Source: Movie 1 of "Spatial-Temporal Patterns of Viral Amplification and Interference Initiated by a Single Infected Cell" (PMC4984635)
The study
The authors follow vesicular stomatitis virus (VSV) on monolayers of BHK-21 hamster kidney cells, with or without defective interfering particles (DIPs, virus-like particles with incomplete genomes), and compare filmed plaques with a computer model.

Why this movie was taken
It is one of three example recordings of plaque growth. Cells were infected in suspension with VSV carrying a red fluorescent protein gene (30 virus per cell) and DIPs at 0, 0.1, 1 or 10 per cell; the dose for this plaque is not given. A few infected cells were then plated among many uninfected ones under agar. Single panel, shown in grey: the signal is the reporter, made in cells expressing viral genes; DIPs give no signal. Wide-field fluorescence, 4x objective, one image every 2 h; the printed clock runs from 11 to 27 h, apparently after infection. Scale bar 200 µm.

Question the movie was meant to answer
How does the area of reporter-positive cells change over time, in size, shape, evenness and brightness?

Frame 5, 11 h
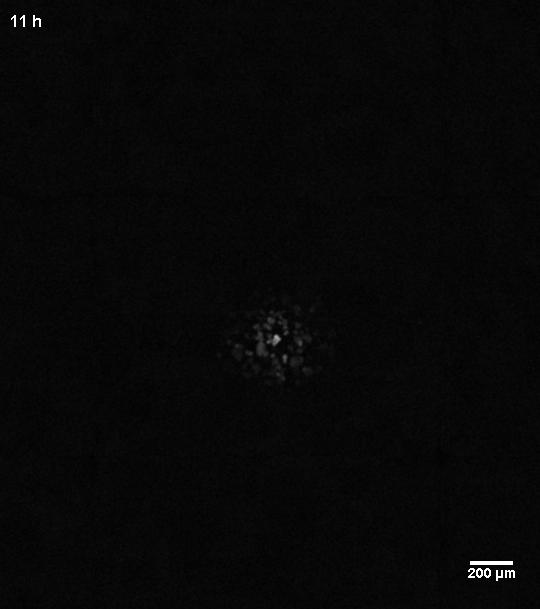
A single BHK-21 cell, infected before plating, has passed VSV to its neighbours and founded a plaque in a monolayer that is otherwise uninfected. VSV enters by endocytosis, and its polymerase transcribes and copies the negative-strand RNA genome in the cytoplasm. New virions then bud from the plasma membrane, in other studies within a few hours. The agar suppresses bulk flow, so progeny should mainly reach nearby cells. The reporter is transcribed from the viral genome, so its brightness tracks accumulated viral gene expression and not virion number. DIPs lack essential genes and compete for resources supplied by full-length virus (PMC2955718), so cells that receive both may make less reporter and fewer infectious particles. The movie probes how this contest shapes spread; the DIP dose here is unknown.

The founder shows nothing at 5 h, becomes just detectable as one faint spot at 7 h, and by 9 h is brighter with a few faint neighbours within about 80 µm, so transmission has already succeeded. At 11 h about 50 positive bodies fill a roughly round patch 400–550 µm across, and its brightest spot sits exactly at the founder's site. The founder needed 5–7 h to show reporter, so the outer cells, over 200 µm away, were probably infected directly by founder progeny that diffused across many cell widths. Cells at the rim are fainter, as expected if they were infected later. Dark gaps could be uninfected, newly infected, DIP-suppressed or dead cells; the reporter cannot distinguish these.

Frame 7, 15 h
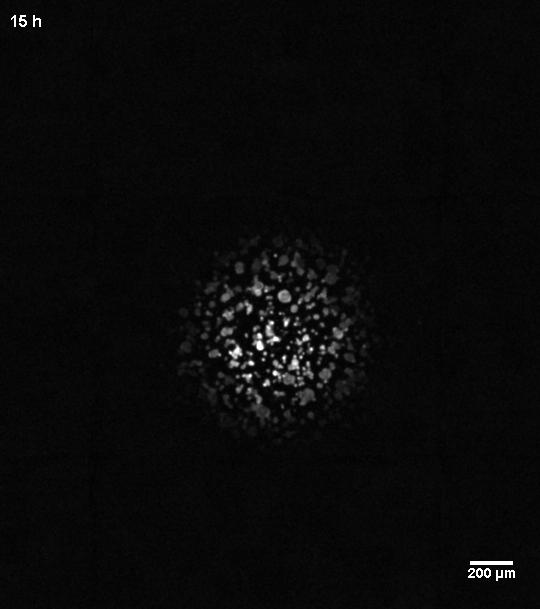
Over these four hours, VSV from the first infected cells has reached fresh BHK-21 cells on all sides. The reporter-positive area grows from about 0.4 mm across, through nearly 0.7 mm at 13 h, to about 0.95 mm, so the front has advanced about 60–65 µm per hour. The plaque remains nearly round and centred on the founder's site, which suggests outward diffusion and re-infection without strong directional flow.

Reporter declines from the interior to the rim, where recently infected cells have had less time to express viral genes. Earlier-infected cells have brightened markedly, and many in the interior are now small, compact bodies separated by dark gaps. This probably reflects rounding, shrinkage and fragmentation: VSV matrix protein on its own makes BHK-derived cells round up and detach, and it also blocks host gene expression (PMC4474437). Vigorous, symmetric growth argues against strong overall DIP suppression so far, but cannot reveal the dose.

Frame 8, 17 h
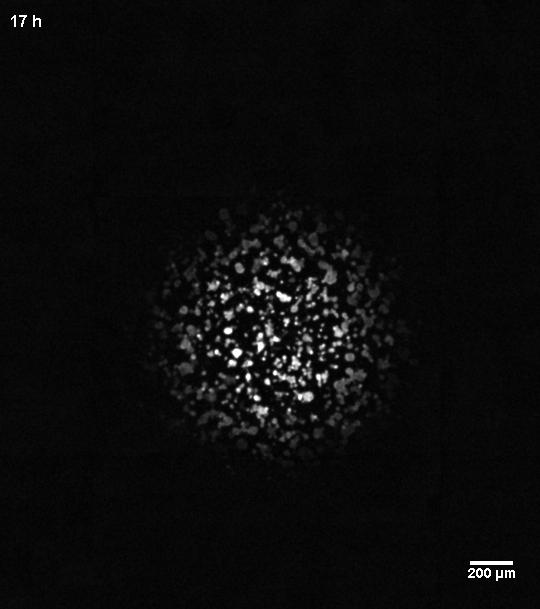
VSV keeps infecting fresh BHK-21 cells on all sides. The reporter-positive area now spans about 1.2–1.3 mm, so the front advanced roughly 60–70 µm per hour, as before. Near-constant radial speed fits repeated cycles of local release, diffusion and infection, in which only rim cells supply new hosts. Any DIPs present have not visibly stalled the front or notched its outline.

Behind it, cells that were faint at 15 h have brightened as viral genes are expressed for longer. Several earlier-infected bodies have collapsed: a large ring-like one above the centre is now a smaller, much brighter clump, and another left of centre has condensed similarly. The ring-like body's total reporter rose by at least a third as it shrank, so it brightened through continued synthesis as well as contraction. Around the founder, accumulation has levelled off: the innermost 100 µm is no brighter overall than at 15 h, with slight local dimming offset by brightening elsewhere. No bright body has been lost, so this looks like cells reaching the end of viral expression, with no sign yet of lysis.

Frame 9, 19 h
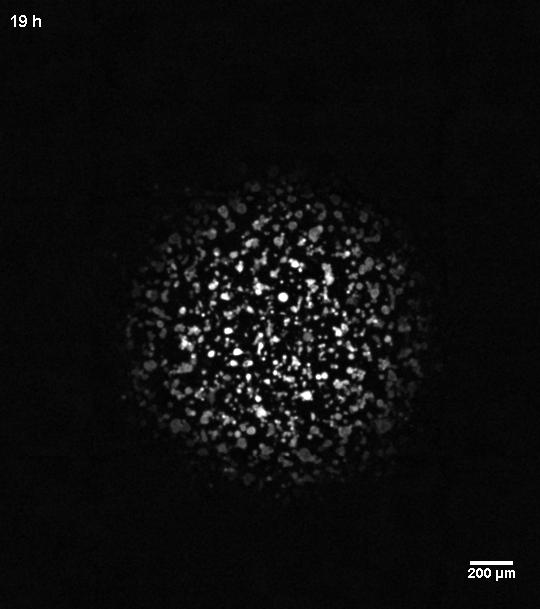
VSV has infected another ring of BHK-21 cells. The reporter-positive area now spans about 1.5 mm and its front is still advancing roughly 60 µm per hour. The outline stays nearly round, without obvious stalled sectors, so any DIPs present still do not visibly hold back the front.

A second wave, of cell collapse, follows behind. Broad, faint cells near the rim at 17 h are now brighter, and many have narrowed or broken into small bodies, while the newest rim cells are broad and dim. This probably means that reporter accumulates for a few hours before matrix protein and host shutoff make cells contract. The elongated clump above the centre has become a compact, very bright sphere, as expected for a dying cell rounding up. Around the founder, reporter falls overall for the first time, by about a sixth within 100 µm, as parts of the cluster thin and dim. Loss there now outpaces synthesis, though detachment could look similar.

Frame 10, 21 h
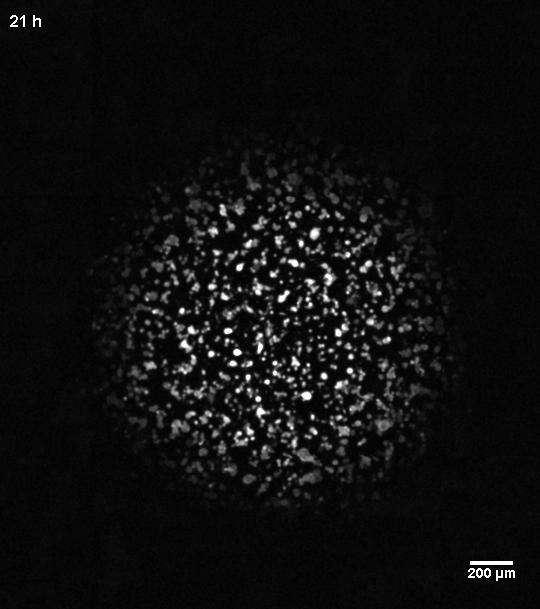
VSV infects another ring of BHK-21 cells, bringing the reporter-positive area to about 1.75–1.8 mm across. The mean front speed, roughly 60–75 µm per hour, is little changed, so there is still no sign of overall DIP slowing. The lower edge gained less than the other sides. Late reporter onset, local cell density or DIP interference could explain this, and one interval cannot decide.

Behind the front, the wave of collapse moves outward. A broad, pale cell in the upper plaque has contracted into a bright, compact body, while one toward the lower left has brightened and become lobed, probably from continued viral expression plus cytoskeletal failure. Near the centre, several bright bodies barely change, so these cells or remnants retain reporter, whereas a faint round one has disappeared, probably by lysis or detachment. The bright sphere above the centre is now elongated and two-lobed, so its rounding at 19 h was not a stable endpoint; it may be blebbing, fragmenting or shifting.

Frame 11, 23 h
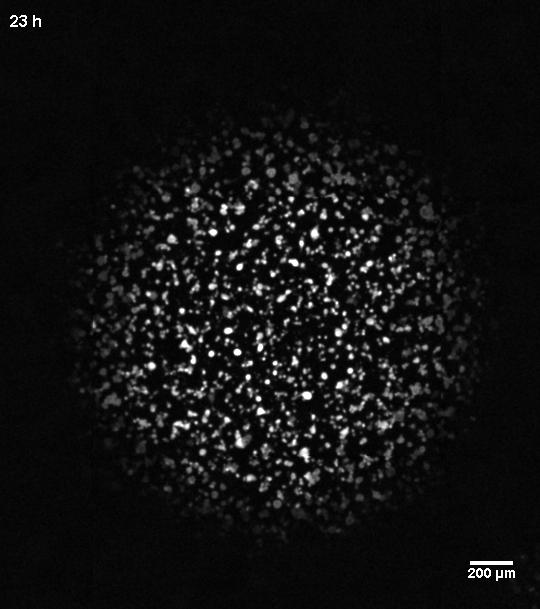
VSV infects another ring of BHK-21 cells, widening the reporter-positive area to about 2 mm, a mean front speed of roughly 60 µm per hour, similar to before. The lower edge, which lagged at 21 h, has kept pace with the others in this interval, so the front there is not stalled. It has not made up the deficit, however: it lies about 0.92 mm from the founder's site, against 1.04 mm on the upper side. Late reporter onset, cell density or local interference remain possible causes. Sparse faint signal also appears in the far lower-right corner, well beyond the front; it is probably a neighbouring plaque or separate infection, though long-range spread cannot be excluded.

The collapse wave continues behind the front. Left of centre, a lobed, paler cell or cluster has condensed into a bright sphere, and a large, pale body in the lower plaque has become compact and bright, as expected if contraction concentrates accumulated reporter. At the founder's site, reporter has fallen by about 40%, and a few other central bodies have dimmed sharply, probably through membrane failure and leakage, while many bright remnants persist. Reporter-positive area therefore records past infection more than active virus production.

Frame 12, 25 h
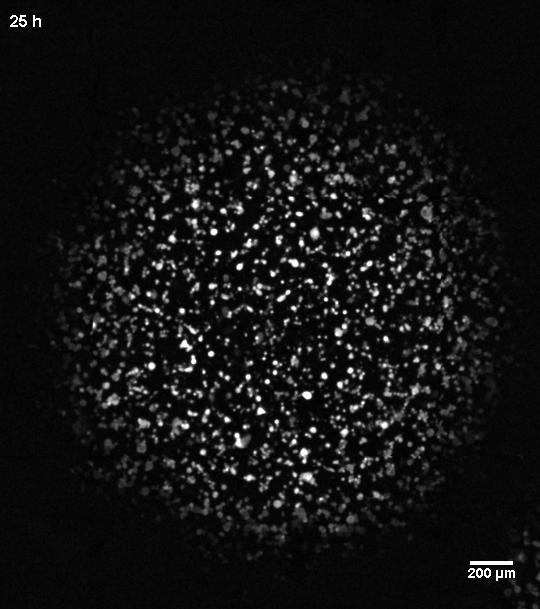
VSV infects another ring of BHK-21 cells, widening the reporter-positive area to about 2.2–2.3 mm. The mean front speed, roughly 60–70 µm per hour, shows no late slowing. Spread is becoming lopsided, however: the upper front ran at 90–100 µm per hour and the lower at 40–50, so the upper edge is now about 1.2 mm from the founder's site and the lower only 1.0 mm. The upper side has led slightly for many hours, which suggests a lasting local difference, perhaps in cell density, agar or DIP load; the reporter cannot say which. The faint group beyond the lower-right edge has brightened and spread into many distinct cells, still separated by a dark gap, so it is more likely a neighbouring plaque than virus seeded from this one.

Inside, reporter is being lost abruptly from individual cells, more often than before. Two very bright, compact bodies about 200 µm left of the founder's site have vanished, and a third, closer in, has lost about two thirds of its signal, while an equally bright neighbour is unchanged. Such selective loss points to single-cell lysis or detachment, and argues against uniform fading. Farther out, pale cells toward the left rim have brightened or broken into smaller pieces as viral expression and collapse continue.

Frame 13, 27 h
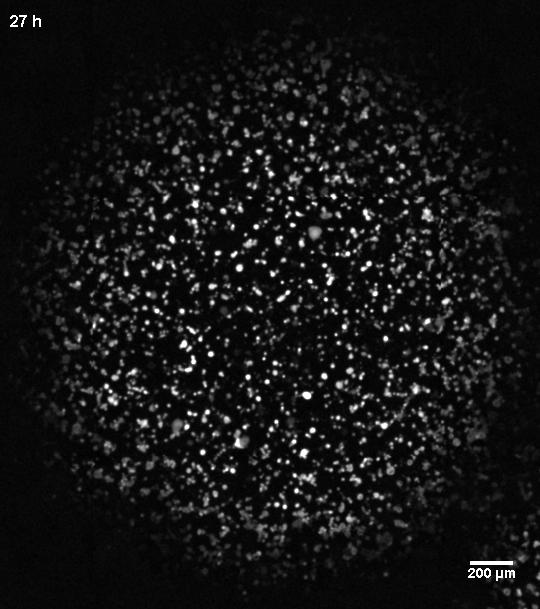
VSV infects one more ring of BHK-21 cells, widening the reporter-positive area to about 2.5 mm, and 2.7 mm along its longer, upper-to-lower axis. On the sides facing away from the neighbouring group the front averaged 65–70 µm per hour. From 11 to 27 h the mean radius grew almost linearly, at about 60–65 µm per hour, although the upper edge, now about 1.4 mm from the founder's site, has outrun the lower, at 1.1 mm. No sector stalled, so strong DIP interference is unlikely, but weak or early effects and the dose remain undetermined. The neighbouring lower-right group has brightened and enlarged, and faint positive cells now narrow the gap; they could come from either plaque.

Inside, more bright, compact cells vanish one by one while others nearby persist unchanged. The losses reach farther out and include the sphere that condensed left of centre by 23 h. Within 200 µm of the founder, cells with strong reporter now cover less than half the area they did at 17 h. The large body high above the centre, which contracted by 21 h, has become broader, rounder and paler, yet its total reporter has hardly changed. It has therefore probably swollen or lifted out of focus, without much leakage. Farther out, pale cells continue to brighten and condense.

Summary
VSV spreads through BHK-21 cells by repeated local transmission: an infected cell expresses viral genes, releases progeny, and those infect neighbours while agar limits bulk flow. The founder became visible as one faint cell at 7 h, had a few positive neighbours at 9 h, and by 11 h was surrounded by about 50 positive bodies in a patch 0.4–0.5 mm across. The infected area then spread on all sides, to about 1.2 mm across by 17 h, 2 mm by 23 h and 2.5 mm by 27 h. The mean front speed stayed at 60–65 µm per hour, without lasting stalls, but one side increasingly outran the opposite one.

Behind the front, cells passed through a sequence. They became faintly positive while broad, brightened as reporter accumulated, then contracted into compact bodies, probably through matrix-protein-driven rounding and host shutoff. Net reporter near the founder peaked at 15–17 h and then fell. From 21 h, and clearly by 25–27 h, individual bright bodies disappeared, probably by lysis or detachment. In VSV plaques on Vero cells, a wave of membrane permeabilization likewise trails earlier chromatin condensation (PMC8310316). By 27 h, a second group of positive cells, first seen at 23 h and most likely a neighbouring plaque, was approaching.

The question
The movie answers the descriptive question clearly for this one plaque. Diameter rose nearly linearly, about sixfold from 11 to 27 h, so area rose about 35-fold or more, depending on how faint a rim is counted. Shape was nearly round until about 19 h, then mildly lopsided: at 27 h the upper radius was about 1.4 mm and the lower 1.1 mm. Brightness stayed granular: the rim was always faint, cells brightened after the front passed, and by 27 h strong reporter covered less than half as much of the central 0.4 mm as at 17 h.

It answers only partly how DIPs matter. Early onset and steady growth make strong interference unlikely, and this recording matches the study's "normal" plaque. In the study's slow-plaque movie, sustained reporter growth begins only at about 19 h, roughly 12 h later than here, and the radius then grows about 35–55 µm per hour. A long delay is therefore the larger difference between these two examples. The dose is unknown here, and intensity mixes viral expression, cell contraction and reporter loss.

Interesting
1. Infected cells lose reporter on very different schedules. Two bright bodies left of the founder's site persisted from 17 to 23 h and were gone at 25 h, while one below the centre persisted throughout. In isolated VSV-infected cells, too, some lyse and others stay intact during imaging (PMC4713429). The difference is clear, the cause uncertain; a membrane-impermeant DNA dye with faster imaging would separate lysis from detachment.

2. Regions reached later peaked dimmer: mean reporter per area reached its highest values within 100 µm of the founder and only about half as much 500–700 µm out, where it peaked at 23–25 h. Later cells may make less reporter, through ageing, depletion or accumulating DIPs, or be infected less synchronously. Confidence is moderate, because the brightest central bodies are clipped; a DIP-free control measured the same way and a probe for DIP genomes would test it.

3. Some positive bodies are 50–70 µm across, large for one BHK-21 cell, and one above the centre broadened and paled by 27 h without losing total reporter. They could be clumps, swollen dying cells or syncytia, since VSV glycoprotein fuses membranes at low pH. Confidence is low; nuclear and membrane labels at higher magnification would decide.

